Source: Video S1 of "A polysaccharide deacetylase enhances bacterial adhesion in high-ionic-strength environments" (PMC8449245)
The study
The authors compare holdfast, a polar adhesin containing polysaccharide, in the marine bacterium Hirschia baltica and the freshwater Caulobacter crescentus, and test what the predicted polysaccharide deacetylase HfsH does, using deletion mutants and controlled expression.

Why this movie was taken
It is the wild-type reference for the ΔhfsH film. Exponential-phase H. baltica were placed on a soft (0.8%) agarose pad in marine broth under a coverslip. Single panel, merged phase contrast (grey, cells dark) and fluorescence. Green is AF488-WGA in the pad, a lectin that binds N-acetylglucosamine in holdfast polysaccharide. H. baltica divides by budding from a stalk. Stated timing is one image every 5 min for 12 h, but the file has 94 frames, so the exact time span is unsure. No clock or scale bar is visible.

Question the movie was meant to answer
Where and when is labelled holdfast material seen as the cells grow, and how does its appearance change, if at all, over time?

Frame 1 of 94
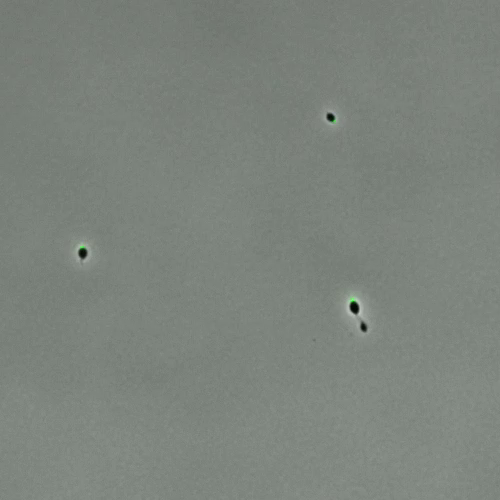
*Hirschia baltica* builds its daughters at a distance: the mother extends a thin stalk from one pole, and the stalk tip swells into a bud that grows and separates. Holdfast is the adhesin that glues a cell to surfaces. In *Caulobacter*, it is made from polysaccharide assembled at the inner membrane, exported at one pole and held there by anchor proteins, and HfsH removes acetyl groups from some of its sugars, which supports its cohesion and anchoring. WGA in the pad binds N-acetylglucosamine, so it reports exposed holdfast polysaccharide, but not how strongly it sticks. This film sets the wild-type reference: when new cells make holdfast, and whether it stays compact on its pole.

The population is sparse and already at mixed cell-cycle stages. One mother carries a smaller bud on a visible stalk, with WGA label on her pole opposite the stalk and none detectable on the bud. A single cell has a polar cap of label facing away from a short, faint stalk, so holdfast and budding sites occupy opposite poles, unlike *Caulobacter*, whose holdfast sits at the stalk tip. A smaller cell without a clear stalk is also labelled at one pole, so holdfast probably appears before stalk growth. No labelled material lies free on the pad.

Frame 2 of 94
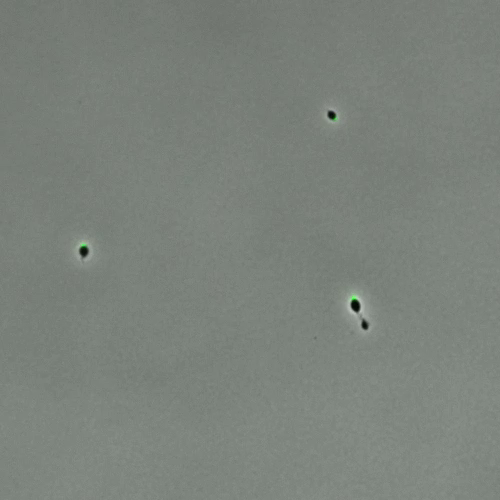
The cells have hardly changed shape over this one interval, nominally about 5 min, which is short for a budding cycle that takes far longer. The mother and bud remain joined by the stalk with no clear bud growth, and the short-stalked cell and the smaller stalkless cell keep their form.

All three labelled cells keep their holdfast as a compact patch on the same pole, with no shedding or spreading onto the pad. This is what firmly anchored polysaccharide would look like, but one interval cannot test retention. The WGA signal rises in all three: by about a tenth on the mother and by about a fifth or more on the two lone cells. This may be new polysaccharide reaching the surface of the younger cells, but lectin still soaking into the holdfast or frame-to-frame flicker could do the same, so one step cannot decide. The attached bud still has no detectable WGA label, so any holdfast it will make is either not yet exported or too scarce to detect.

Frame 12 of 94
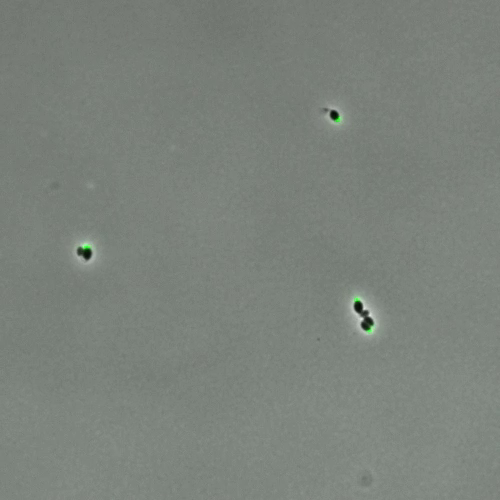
These cells are moving through the budding cycle while each keeps and enlarges its holdfast on one pole. The smaller, stalkless cell gives the clearest sequence: a faint stalk grows from the pole opposite its label by frame 3 and thickens at its tip by frame 10. Its WGA signal rises at least threefold, so it is probably exporting more polysaccharide.

The first bud now makes its own holdfast. Label appears by frame 4 at its outer pole, away from the mother's stalk, and strengthens about ninefold by frame 12, so a daughter exports holdfast at the pole opposite its origin while still beside its mother's stalk. A second body swells next to the bud over frames 3 to 5. It enlarges from a small pale point, which fits a further bud or a cell tilting into view better than a motile cell landing. From frame 10 a small body emerges between mother and pair, probably her next bud.

The short-stalked cell's stalk fades from view by about frame 5, and a small bump appears on its flank by frame 7 and grows steadily. This is probably a bud on a stalk bent beneath the cell. Labelled material stays at cell surfaces, without visible shedding.

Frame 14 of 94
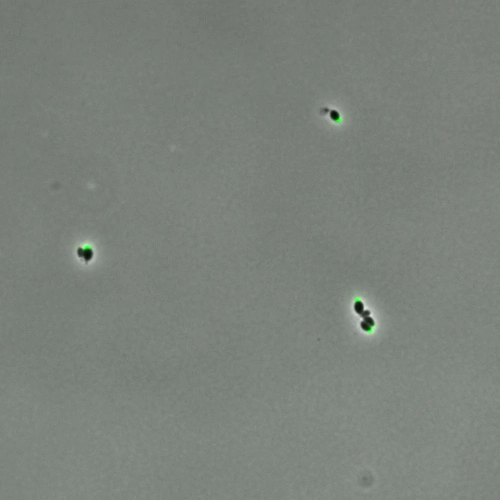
The most advanced change is at the newly stalked cell, whose stalk tip is thickening into what is probably an early bud. The swelling is darker and broader than at frame 12, with a paler part beyond it that may lie out of focus. Growth is therefore being directed to the stalk tip while the holdfast stays compact on the opposite pole.

The short-stalked cell shows its stalk again, bare and still pointing away from the WGA-labelled pole, while its young neighbour has lengthened at its side. If the neighbour grew on the bent stalk, it has probably now separated and freed the stalk to swing back. A second stalk is also possible, since *H. baltica* cells carry one or two [PMC3368421].

In the cluster, the small body between mother and pair persists without clear growth. WGA label at the pair's outer end continues to strengthen and extends along one flank, so the second daughter probably carries holdfast beside the first, although the two lie too close to separate fully. No labelled material has visibly been released onto the pad.

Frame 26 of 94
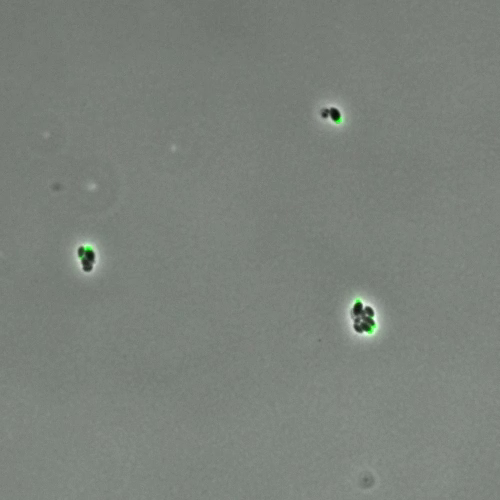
All three families are now building daughters at their stalk ends, while the older mothers keep their holdfast at the opposite pole. The newly stalked cell's tip swelling has become a distinct, rounded bud, which supports the earlier reading. The short-stalked cell lengthens its stalk, whose tip forms a small knob by frame 16, and a body fills in beside it from frame 17. By frame 26 there are two dark lobes, perhaps a daughter plus its own outgrowth or a second daughter.

The cluster changes fastest. The small body between mother and pair grows steadily to nearly daughter size, supporting its identity as her next bud. Further bodies emerge around the pair from about frame 18, so the earlier daughters are probably budding too, though crowding hides the stalks.

WGA label broadens along the pair's outer flank, and a small patch appears by about frame 16 at one end of the short-stalked cell's neighbour, probably newly exported holdfast. It comes about ten frames after that neighbour first bulged from the mother's flank. The mother in the cluster carries about twice the label she began with, still as one compact patch. The youngest buds have no clear label, consistent with export after early bud growth, and no shedding is visible.

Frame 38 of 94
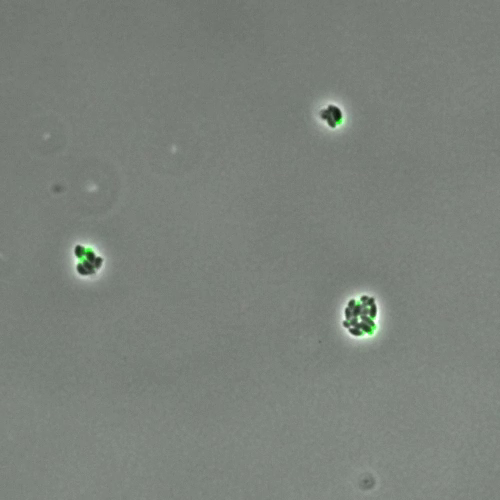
The families have entered rapid multiplication: older mothers keep budding while daughters begin reproducing too. The cluster nearly doubles the area it covers in 12 frames, and small bodies keep appearing at its rim as earlier buds fill out. Daughters stay packed together, probably because the pad limits swimming and separation, and perhaps because holdfast helps cells stick together, as it does in the star-shaped rosettes this species forms in culture [PMC3368421].

WGA label now marks several contacts inside the cluster as well as its outer flank, and a small patch appears at the opposite rim by about frame 36. New daughters have probably exported holdfast, though crowding prevents assigning each patch to a cell pole. The cluster mother's holdfast becomes enclosed by growing neighbours, but its signal falls only by about a tenth, so she has probably retained it.

The lone mother keeps her polar patch while a second body emerges beside her from about frame 30, either another bud or the first daughter's own. In the third family, label lies largely between the cells. No labelled material visibly spreads onto the pad, consistent with wild-type holdfast staying anchored.

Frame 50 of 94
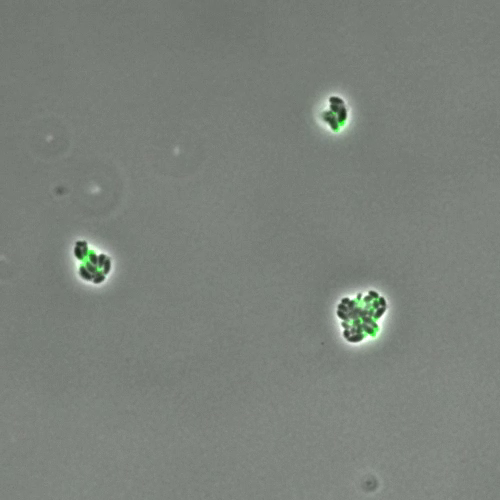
All three families keep multiplying, and in the third one the cells now arrange themselves like a rosette. From about frame 42, several of its cells radiate around a compact spot of WGA label, with new bodies appearing on the outer side. In culture, *H. baltica* forms rosettes joined at holdfast poles [PMC3368421], so daughters are probably held together at their adhesive ends and bud outward, although crowding could also align them.

The large cluster grows by about two thirds in area and bulges into lobes. A small rod appears in a notch of its rim at frames 39 to 42 and then stops enlarging, perhaps because it is tilted or a stalled bud. It sits directly over the founder mother's holdfast pole, where label rises by nearly half, so her holdfast is retained, probably with some added by neighbours.

The lone mother keeps her patch at the family's edge, and label reaches the adjacent daughter's tip by about frame 44, perhaps the daughter's own new holdfast or contact with the mother's. At the mother's opposite end one body is distinct by frame 40 and another by frame 46, and a thin projection beside them from frame 42 is probably her stalk. No label visibly spreads onto the pad.

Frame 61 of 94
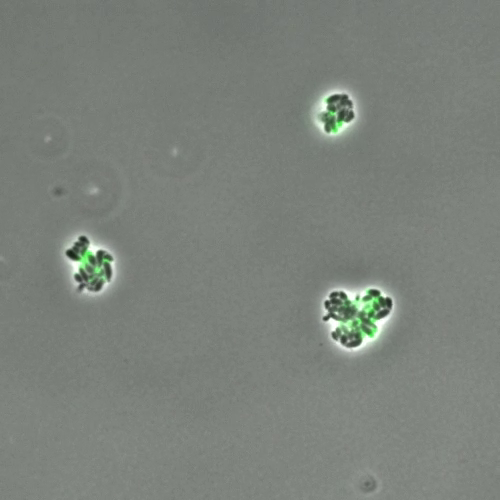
The families keep multiplying by outward budding, and a rim cell of the large cluster now shows it unusually clearly. A thin projection emerges there by frame 54, and within two frames it is thicker and ends in a dark knob, which persists through frame 61. This is probably a stalk carrying a bud away from the crowd, although its abrupt start suggests that the structure may have pivoted into view. A similar projection appears at the third family's rim by frame 57 and thickens. Neither tip has clear WGA label, consistent with holdfast export following early bud growth.

The large cluster deepens into three lobes as daughters push outward, while its WGA label stays concentrated at interior contacts and the clefts between lobes. This fits loose rosettes held at their holdfast poles, but crowding remains an alternative. The lone mother's and third families each grow by about 60% in area, ahead of the large cluster's 40%. A new body fills out at the lone mother's flank by frame 54, where her stalk projected earlier, so it is probably her next bud. New label at her family's far edge from about frame 58 suggests that a daughter has exported holdfast. No label visibly spreads onto the pad.

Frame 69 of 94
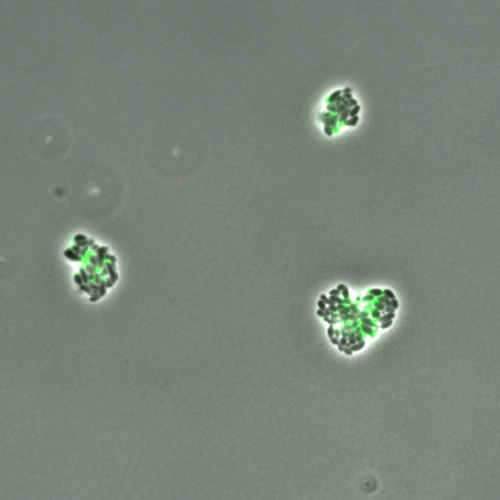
The families keep expanding by adding daughters around their edges, and the large cluster rearranges as its cells push against one another. Around frames 66 to 70 the cells of one lobe spread apart, many small bodies crowd its rim, and cells from two lobes come together and begin to close the cleft between them. The knob-tipped projection lasts until about frame 66, when it looks like a longer body, then swings against the lobe by frame 68. Its bud has therefore probably grown and been pushed back into the crowd on a flexible stalk. The small body in the notch shrinks to a point, so it was probably tilting out of view or stalled rather than growing as a bud.

Holdfast lies mainly inside the two larger families, where label is roughly twice as dense in the inner half as at the rim. The lone mother's family differs: her patch and a daughter's still sit at its edge, so holdfast does not always end up inside. New label on the third family's smaller lobe suggests that a daughter there has exported holdfast. Most other rim cells lack clear label. No labelled material spreads onto the pad, although crowding hides whether each patch remains polar.

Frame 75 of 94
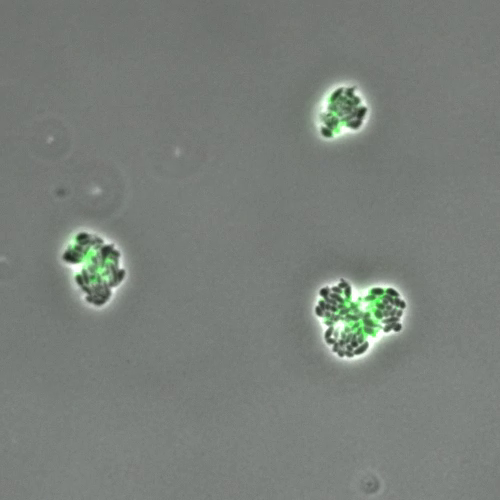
The families are still expanding by budding at their rims, and growth may now be starting to push cells over one another. Inside the two smaller families, cell outlines become less distinct by frame 75, while the large cluster stays comparatively crisp. Crowded daughters are therefore probably overlapping or tilting out of the single layer, although a local focus difference could look similar.

The large cluster grows by about a fifth in area over these six frames, with no sign of slowing. A dark, rounded body now stands out at the corner of one lobe, probably a daughter filling out or being pushed outward. Fine points appear at the rims of another lobe and the lone mother's family, and may be new stalks or tilted young buds.

Holdfast remains concentrated among inner cells and at lobe junctions in the two larger families, while in the lone mother's family the strongest patches stay at one edge. Most outermost bodies lack clear WGA label. The patch on the third family's smaller lobe persists, supporting retained holdfast there. No label visibly spreads onto the pad, but overlap makes individual poles harder to follow.

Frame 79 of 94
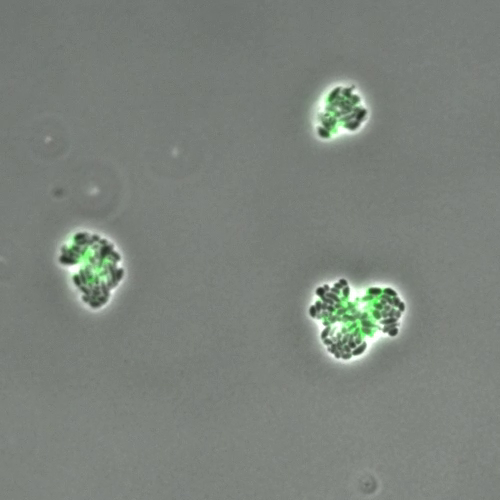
Growth stops abruptly in all three families within this interval. Through frame 77 they still expand, each covering about 4 to 6% more pad than at frame 75, and then from frame 78 their outlines nearly freeze. Before the stop, the fine point at one lobe's tip swells into a small, rounded body by frame 77, probably a young bud filling out, although a tilted cell rotating into view could look similar. Afterwards it keeps its size, and the smallest family's fine point does not swell.

Families of very different size stop together, so crowding within each one is an unlikely cause. A change they all share is more likely. *H. baltica* is strictly aerobic [PMC3368421], so oxygen running out under the coverslip is one possibility, and nutrients, light or temperature are others. If the last frames were taken closer together, growth would also seem to stop.

Cell outlines in the two smaller families stay as indistinct as at frame 75, so daughters may well overlap there. WGA label stays where it was, at inner contacts in the two larger families and along one edge of the smallest, with no visible shedding onto the pad.

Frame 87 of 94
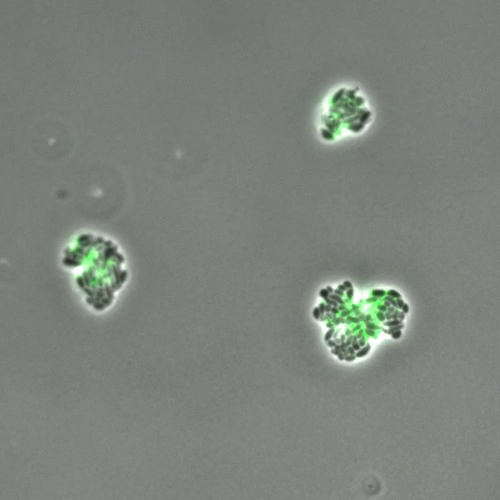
Growth remains stopped in all three families. Each keeps almost the same outline and cell arrangement over eight frames, nominally 40 minutes, whereas their covered areas earlier doubled about every 16 to 19 frames. Their slight common shift is stage drift, not motility. Oxygen or nutrient shortage under the coverslip, or damage from repeated illumination, remains possible. Uneven frame timing or growth out of the focal plane could also contribute, although outlines have not grown more blurred.

The small body at the lobe tip persists without clear enlargement, and the smallest family's edge point still does not swell, so neither can be called an actively growing bud.

WGA-labelled holdfast stays at the same sites: inner contacts and clefts in the two larger families, edge patches in the smallest. No clear new patches form at the rim and no release is visible. Its signal is nearly constant, so export has slowed along with growth while the polysaccharide already outside is retained, although crowding still hides individual poles.

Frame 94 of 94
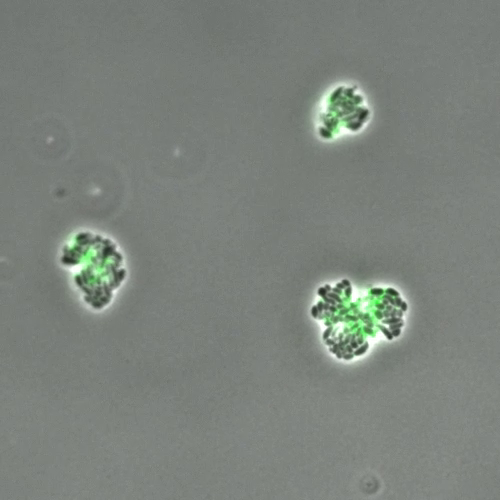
The families remain stopped, and the large cluster makes only one clear local adjustment. At the cleft between two of its lobes, an elongated rim cell swings free of its neighbours at frame 88 and stays there. Such a single step looks like a mechanical release, perhaps of a cell held under pressure by the crowd, rather than growth. A faint point also appears in another cleft by about frame 92; it could be a stalk tip, but it is too small to call a bud. The two smaller families keep their arrangement, which does not reveal whether nutrients, oxygen or light is limiting.

WGA-labelled holdfast persists at inner contacts and clefts of the two larger families and at the edge of the smallest, with no convincing new rim patch or release onto the pad. Across the film, holdfast begins as compact polar patches, opposite the stalk where one is seen, appears on the first daughter's outer pole, and then multiplies as families grow. This fits well-retained wild-type holdfast, but crowding hides late polarity, and HfsH's contribution can be judged only against the mutant.

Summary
*Hirschia baltica* places its adhesive and its growth at opposite poles: holdfast is exported at one, while a stalk at the other carries the bud. Times assume 5 min per frame and are uncertain. At the start, three cells had WGA-labelled polar holdfast, including a small cell without a visible stalk; the attached bud had none. By frame 4 (about 15 min) label appeared on that bud's outer pole, and it strengthened through frame 14. The small cell extended a stalk opposite its holdfast. Each founder became a packed family whose area doubled about every 16 to 19 frames (roughly 1.5 h). Label multiplied, mainly at inner contacts in the two larger families but along the edge of the smallest. After frame 77 (about 6.3 h) growth stopped abruptly in all three families, which kept their labelled holdfast to the end.

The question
The movie answers this largely for early cells. Frames 1 to 14 show compact label at one pole, opposite the stalk where one is visible, and present before the small cell's stalk can be seen. The first bud's holdfast can be assigned to its outer pole from frame 4. The first mother's patch nearly doubled in signal by frame 26, stayed on its pole, and persisted after neighbours enclosed it. Frames 26 to 77 show single patches giving way to many; frames 78 to 94 show them persisting with little change. No label spreads onto the open pad, but local shedding within families cannot be excluded. In the matching mutant film, one polar patch lengthens into a curl, patches swell into large blobs, and label becomes nearly continuous across the main family. This difference fits a role for HfsH in keeping holdfast compact, though display settings differ and one film of each is not a measurement.

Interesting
1. In the third family, cells radiate around a compact labelled spot from about frame 42. *H. baltica* forms rosettes through its holdfast in culture [PMC3368421], so holdfast poles may bind relatives and direct budding outward. Confidence is low to moderate, because older cells also end up inside and the smallest family keeps its main patches at the edge. Compare a holdfast-null strain on identical pads, using membrane dye and confocal imaging to map poles.

2. A daughter exported holdfast beside its mother's stalk, and the small founder had holdfast before a visible stalk. Export may therefore begin after early bud growth and before the daughter's own stalk, possibly prompted by surface contact. The order is seen in two cells only; the trigger is a guess. Track isolated newborns in microfluidics, controlling contact and blocking new synthesis.

3. Families differing several-fold in size stopped growing together after frame 77, without slowing gradually. This favours a sudden shared cause, such as oxygen loss for this strict aerobe [PMC3368421], light or temperature, over crowding. Closer spacing of the last frames could mimic it. The mutant film shows no such stop through its 178 frames. Confidence is high for the stop in these frames, low for its cause. Record exact timestamps, vary illumination and coverslip oxygen access, and refresh the medium.

